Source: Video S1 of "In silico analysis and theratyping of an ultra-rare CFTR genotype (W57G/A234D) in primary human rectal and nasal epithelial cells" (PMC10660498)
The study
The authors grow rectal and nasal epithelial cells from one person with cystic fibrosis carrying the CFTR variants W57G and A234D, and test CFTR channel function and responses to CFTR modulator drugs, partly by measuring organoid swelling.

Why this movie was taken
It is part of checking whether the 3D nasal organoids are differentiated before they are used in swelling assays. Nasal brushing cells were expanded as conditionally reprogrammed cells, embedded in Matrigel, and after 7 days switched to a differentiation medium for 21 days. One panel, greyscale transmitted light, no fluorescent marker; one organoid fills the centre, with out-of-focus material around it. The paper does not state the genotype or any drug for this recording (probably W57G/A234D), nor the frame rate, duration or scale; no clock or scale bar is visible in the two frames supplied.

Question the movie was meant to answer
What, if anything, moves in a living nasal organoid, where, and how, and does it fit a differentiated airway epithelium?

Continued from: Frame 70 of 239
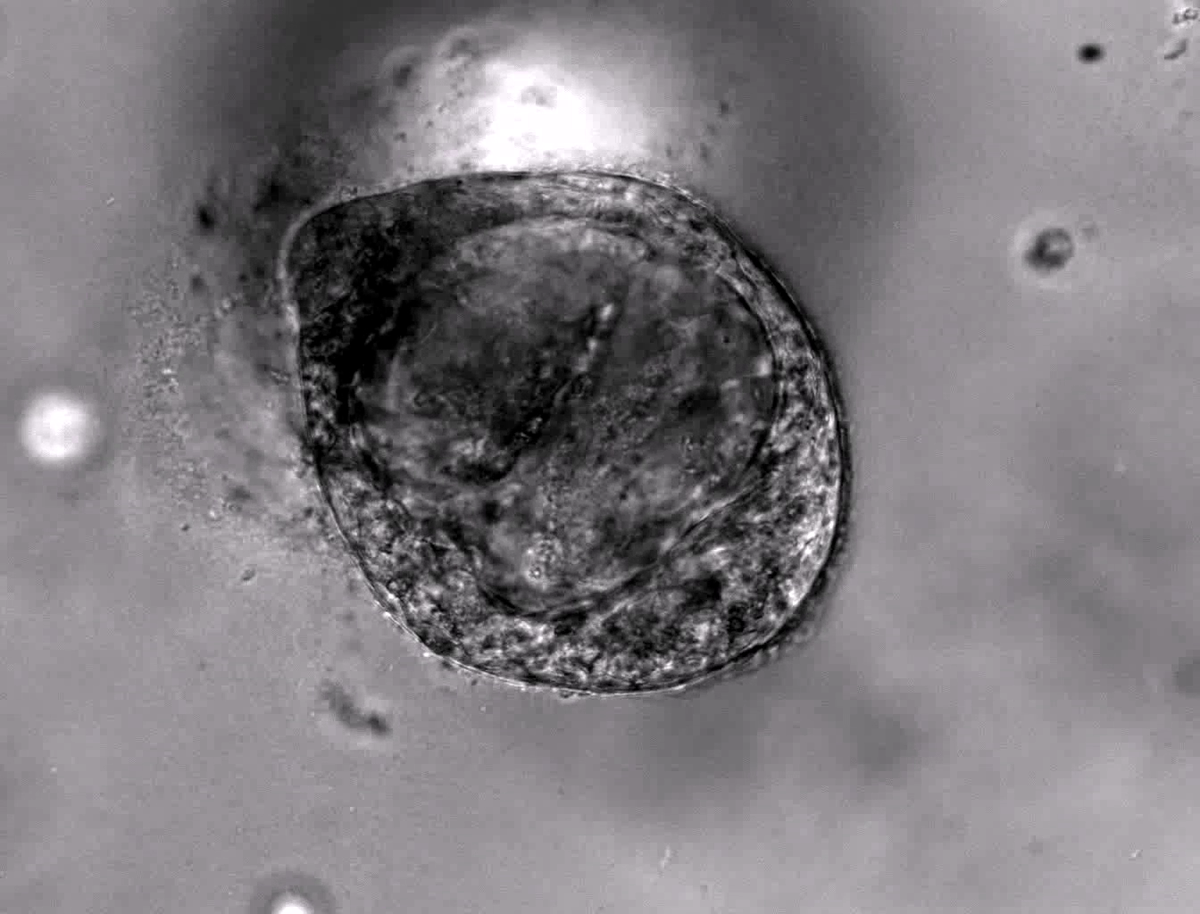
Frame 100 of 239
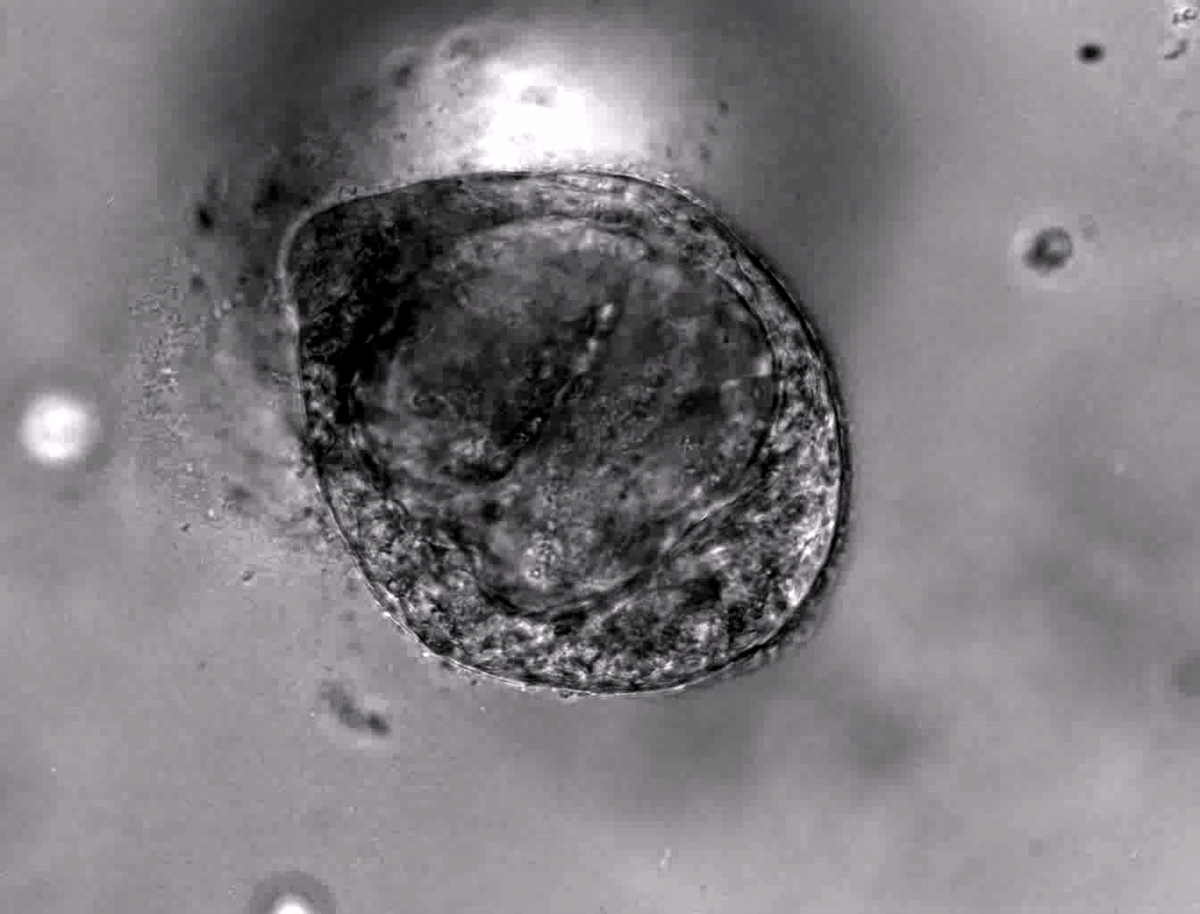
The probable ciliary beat continues at the luminal border through these thirty frames, with the two strong spots alternating about every two and a half frames. Weaker flicker is also present on the border beneath the granule cluster, so active cells seem to be distributed in patches, as expected where multiciliated cells are interspersed with secretory and basal cells.

The wall and lumen keep their outlines, and the bright bead at the tip of the luminal streak stays in place, with no drift, rotation or stepwise transport. The streak therefore behaves as part of the epithelium or as anchored mucus. Late softening of the lumen comes with blocks in the cell-free gel, so it is compression and not a loss of ciliary activity.

The short pale mark at the inner border of the thin flank persists in both sharp and softened frames and does not bend or swing, so it is probably a fixed structure such as a cell edge or small fold.

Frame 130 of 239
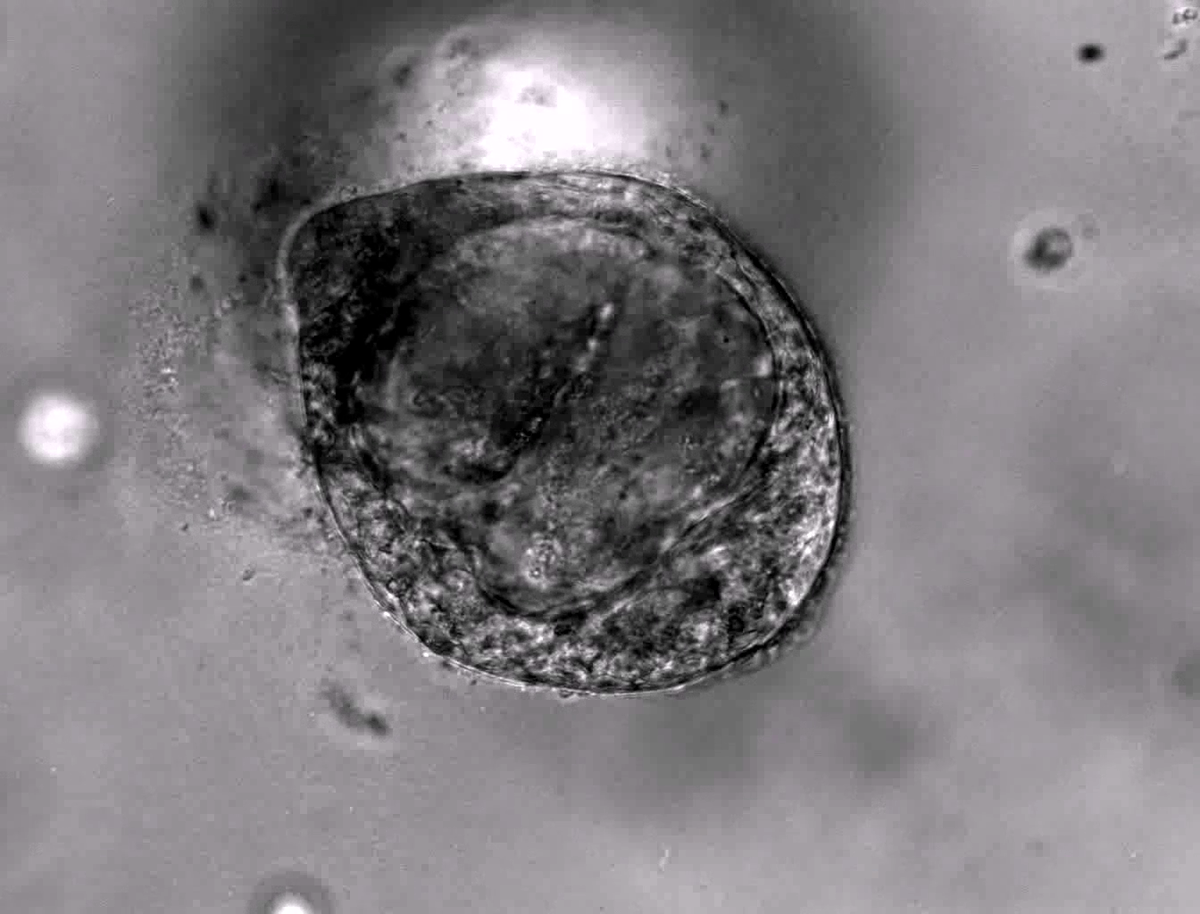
The luminal border keeps its rapid, local movement over these thirty frames, with each strong spot holding its own steady rhythm. The two rhythms differ slightly, which fits separate groups of cilia and rules out a shared lamp or stage fluctuation as the cause.

The epithelial wall keeps its thickness, the lumen its outline, and the streak with its bright bead stays fixed. A tiny dark granule just inside the lumen, beside the thin flank, also stays in place; it stands out better in the later frames only because fine detail returns to the whole image before softening again.

That granule is a useful local test of transport, because it appears to lie close to the inner border and not far from a beating spot. In other nasal organoids, luminal fluid and mucus circle within the lumen (PMC7349680), yet this granule neither drifts nor circles. It is probably held in mucus or belongs to a cell above or below the midplane.

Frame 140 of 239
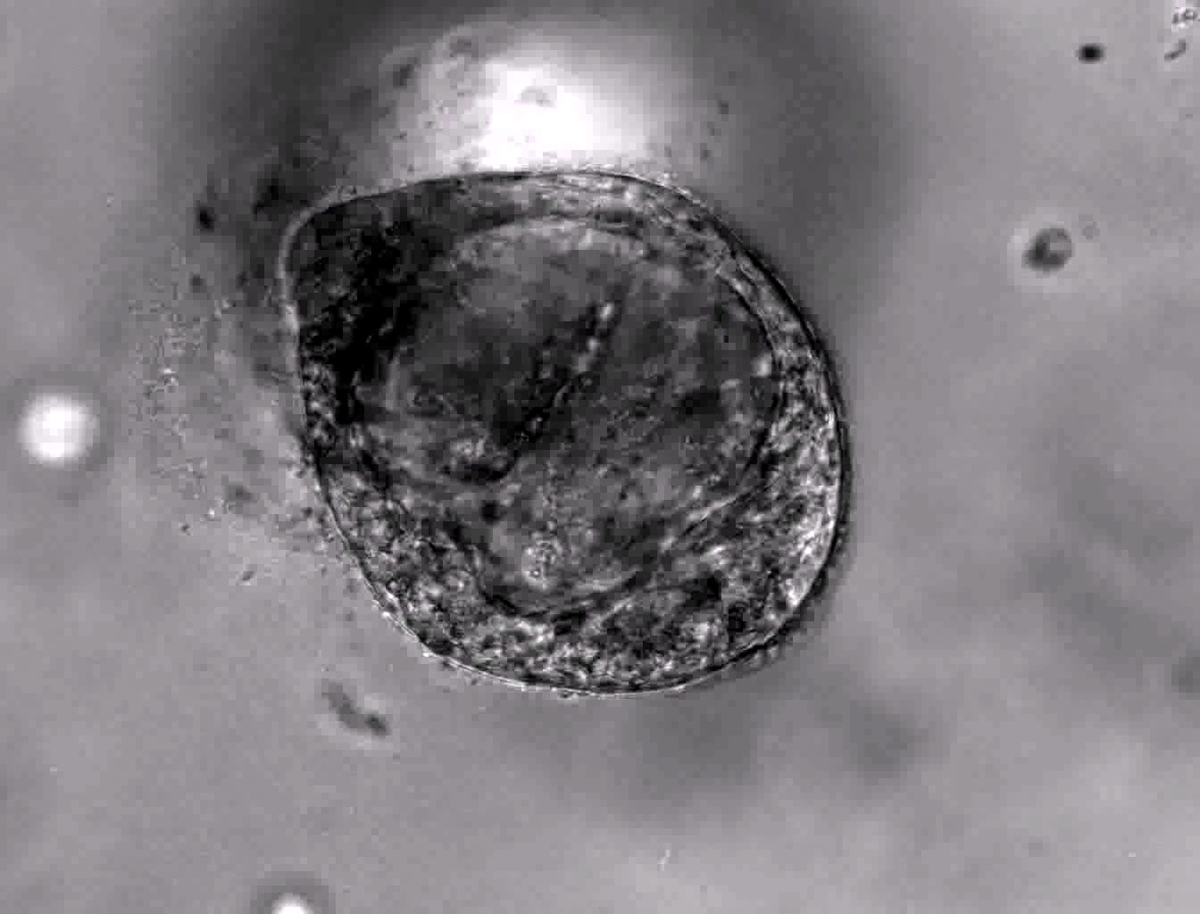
The probable ciliary beat continues at the luminal border over these ten frames, and it is still there across the abrupt loss of fine texture in the last frame. That loss is a video reset and not a change in cilia or mucus.

The reset is informative about what does not move. Near-identical frames before it could partly reflect the video copying old detail forward, which would make fine structures look stiller than they are. After it, the bead and the tiny dark granule beside the thin flank are still in place, so their lack of net transport is probably real, and they are most likely held in mucus or in cells.

The wall shows no contraction or swelling. The organoid thus combines active strokes at its apical border with luminal contents that stay where they are.

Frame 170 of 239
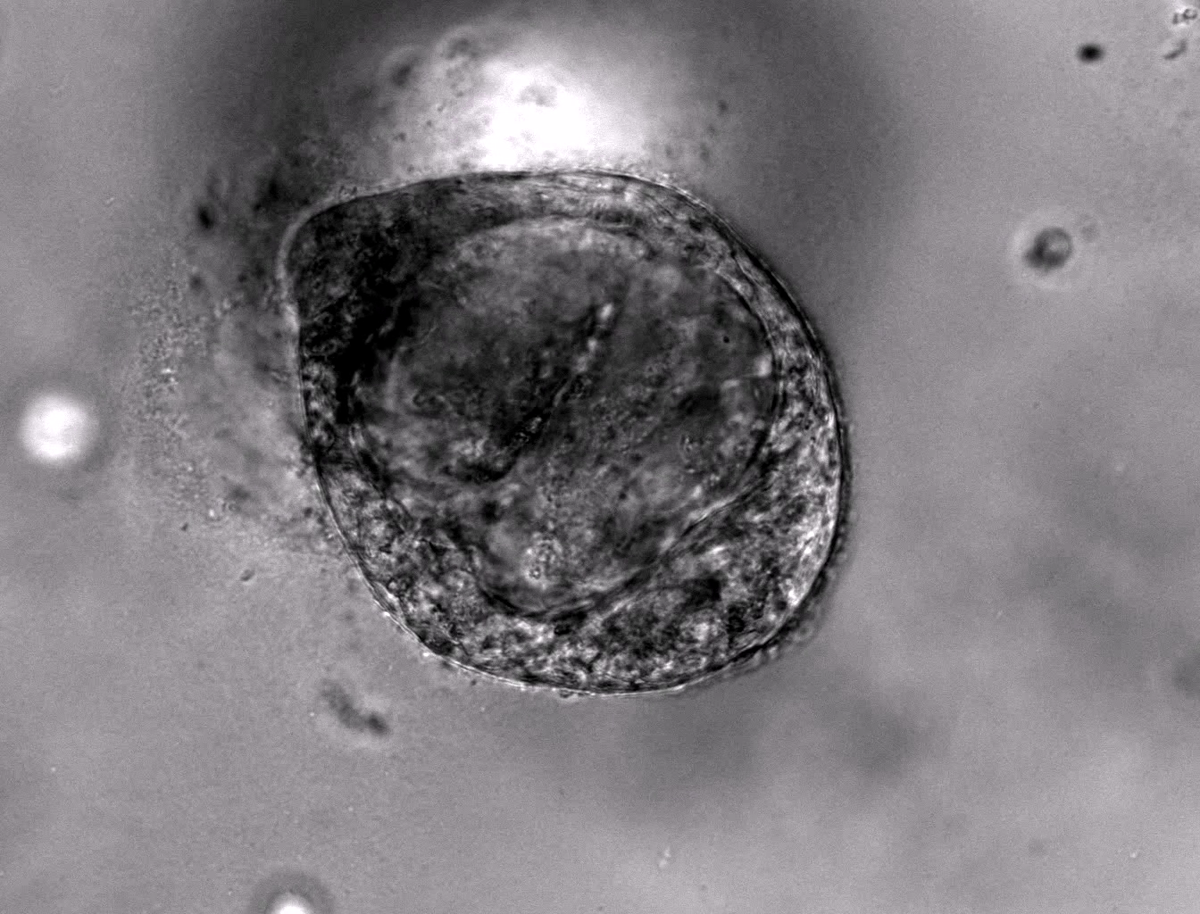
The luminal border goes on flickering at the same spots through these thirty frames, before and after fine detail returns to both organoid and cell-free gel. The returning detail is video recovery; the flicker does not start with it, so it does not mark cilia becoming active.

In the clearer view, the luminal streak runs into a thin dark line that hooks at its lower end toward the inner border. That continuity slightly favours a fold or crease in the epithelium over a mucus strand, although anchored mucus could look similar. Small rounded outlines over the lumen also hold their positions; they may be cells or vesicles above or below the midplane, or shed cells trapped in mucus.

The epithelial wall and lumen keep their outlines, and the scalloped outer band shows no stroke, so the movement remains confined to the luminal side.

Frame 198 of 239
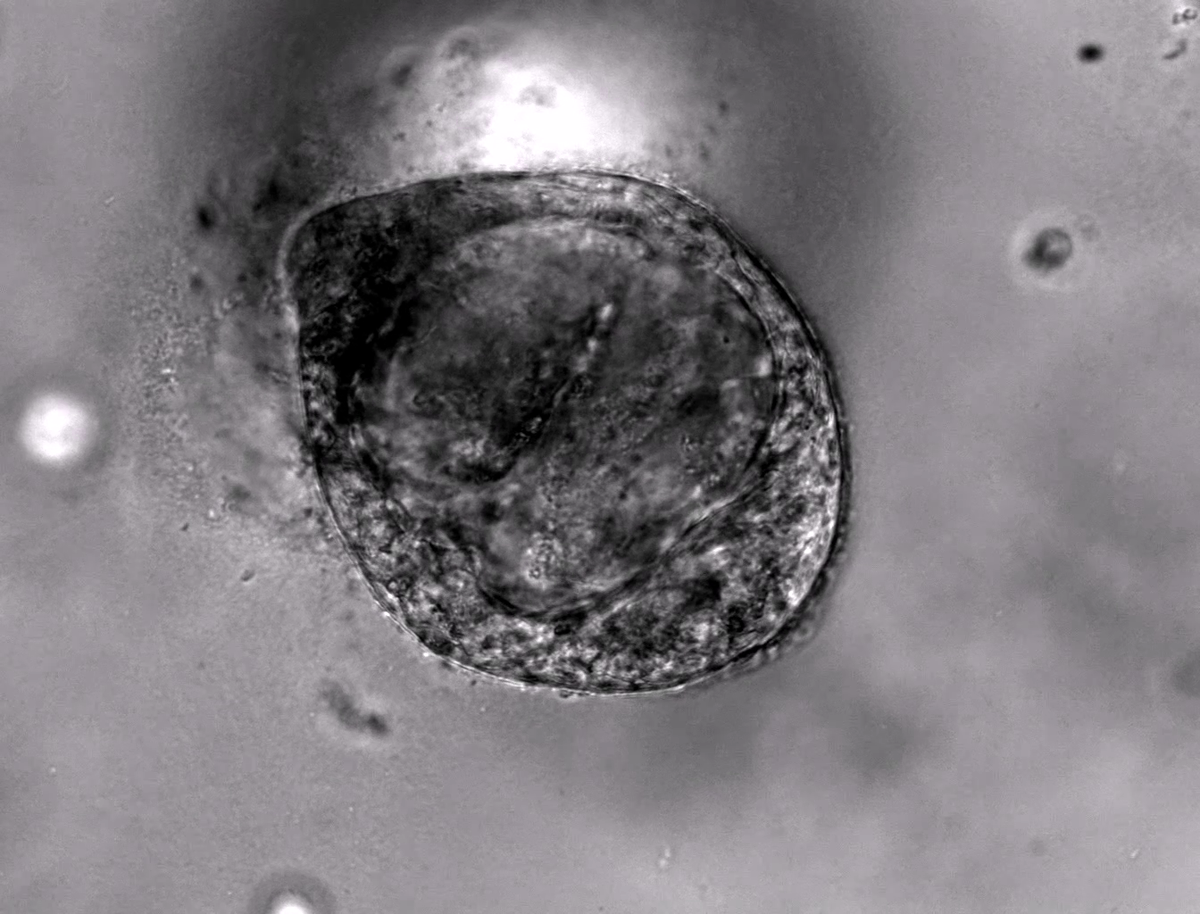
The probable ciliary beat persists at the luminal border through another episode of video smoothing, with no visible pause or slowing. Because the spots keep both place and rhythm, the same cells are probably responsible throughout.

The epithelial wall keeps its thickness, and the luminal streak, the tiny dark granule and the pale mark beside the thin flank return to the same places after the smoothing, which also blurs the cell-free gel. The luminal contents therefore still show no net transport, and they are probably held in mucus or belong to cells outside the midplane.

The pale mark joins a thin line that extends a short way into the lumen, and both stay rigidly in place. This supports a cell boundary or small epithelial fold there, in contrast to the neighbouring border spot, which changes in almost every new picture.

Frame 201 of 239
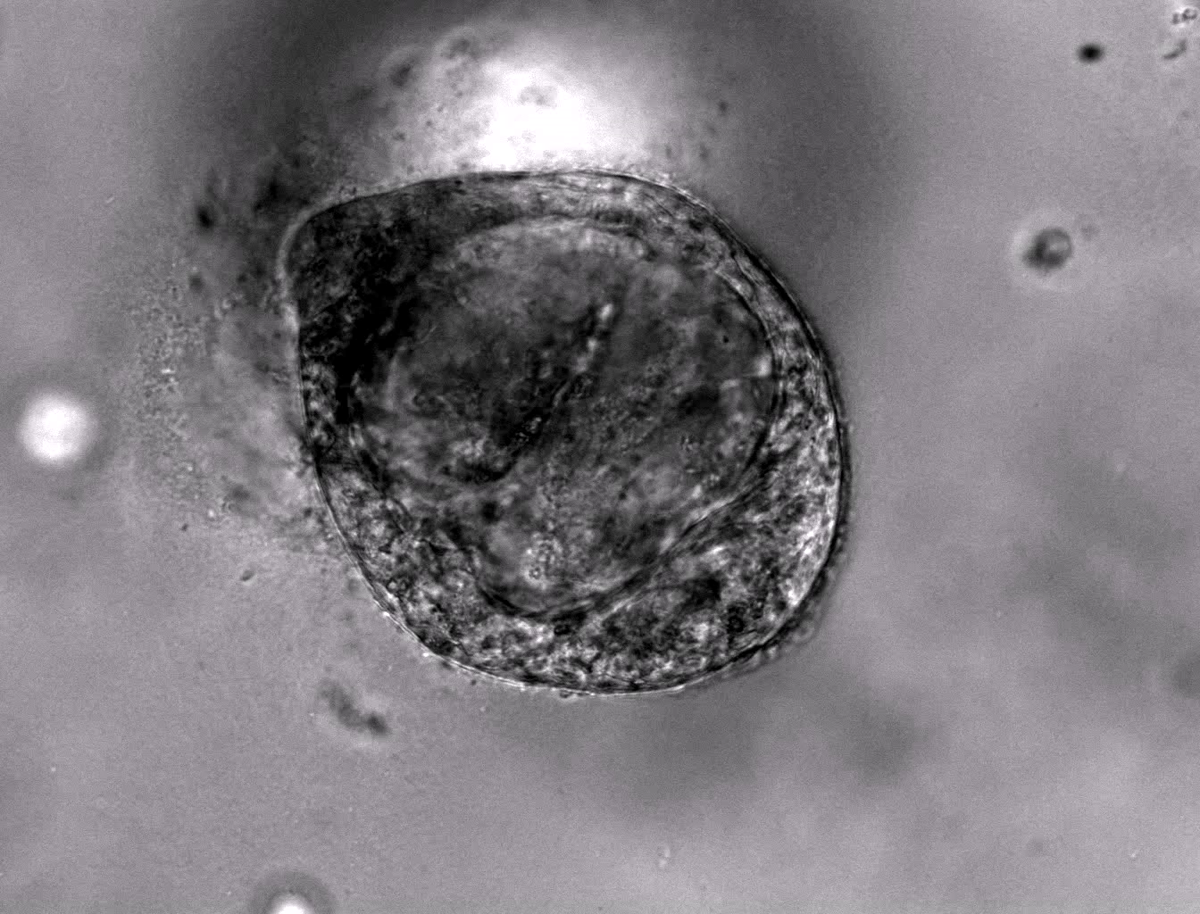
The luminal border moves clearly within these four consecutive frames: both strong spots reverse in brightness, and the spot at the far end of the thick flank changes too, while the wall, the streak and the tiny dark granule stay in place. Fine grain returns to the cell-free gel, which is video recovery, but it is diffuse and much weaker than the change at these spots, where cilia are probably beating.

On the outer edge, on the side facing the scattered debris, the epithelium carries a small dark cluster of short strands pointing into the gel. These may be matrix fibres, adherent debris or cell protrusions; outward-facing cilia are unlikely, since the strands keep the same angle from frame to frame. Particles in the gel nearby also stay put, although Matrigel could hold them even if cilia were beating beside them.

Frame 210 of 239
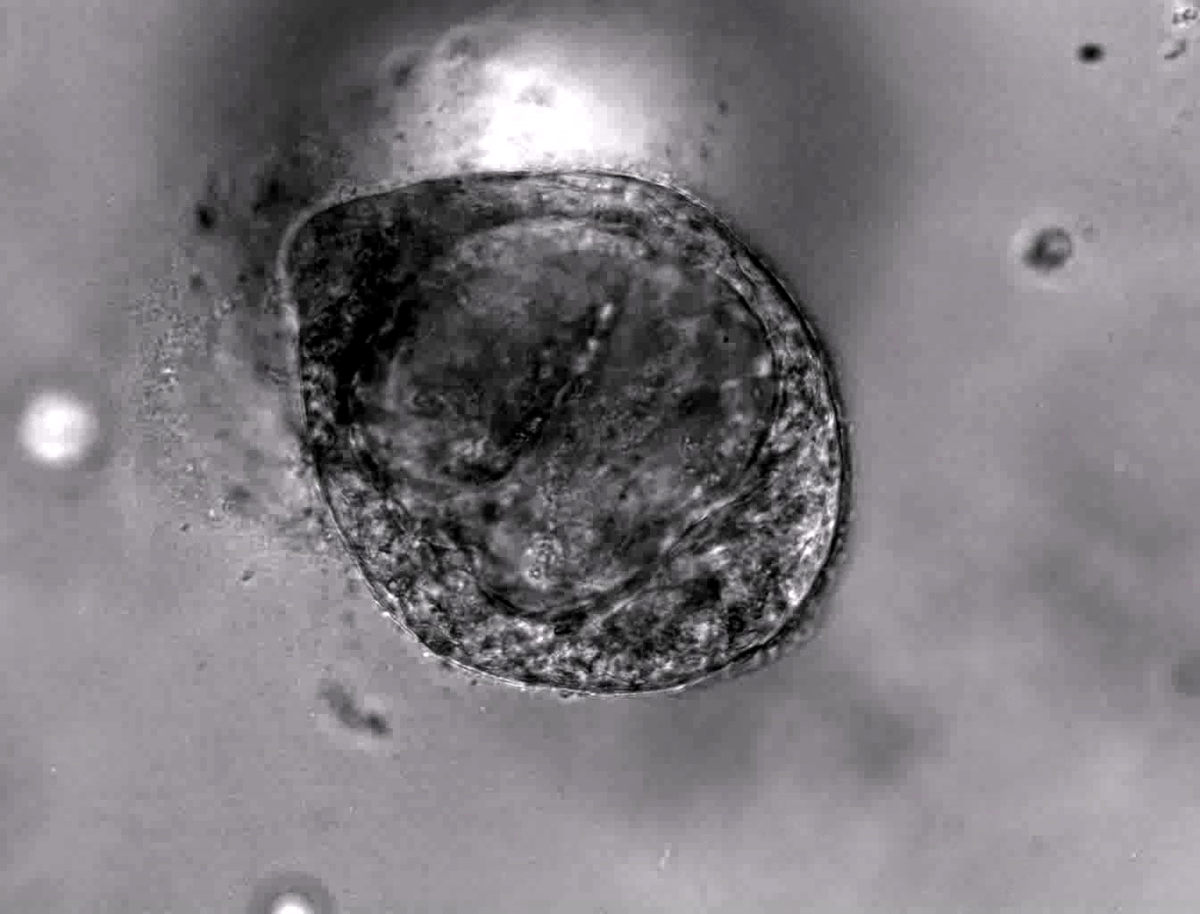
The probable ciliary beat continues at the luminal border over these nine frames, including across the video reset in the last one. Elsewhere along the thin flank, the wall keeps both of its borders, and the tiny dark granule, the pale mark and the thin line joined to it stay in place, so there is still no sign of contraction, swelling or luminal transport. The gel loses fine grain in stages and the lumen softens with the last frame, which is compression and not a change in cilia or mucus.

The short strands on the outer edge, facing the scattered debris, also become indistinct at the reset, so their fading cannot be read as a ciliary stroke or as retracting protrusions. Before it, they show no swing, whereas the luminal spots alternate over the same frames.

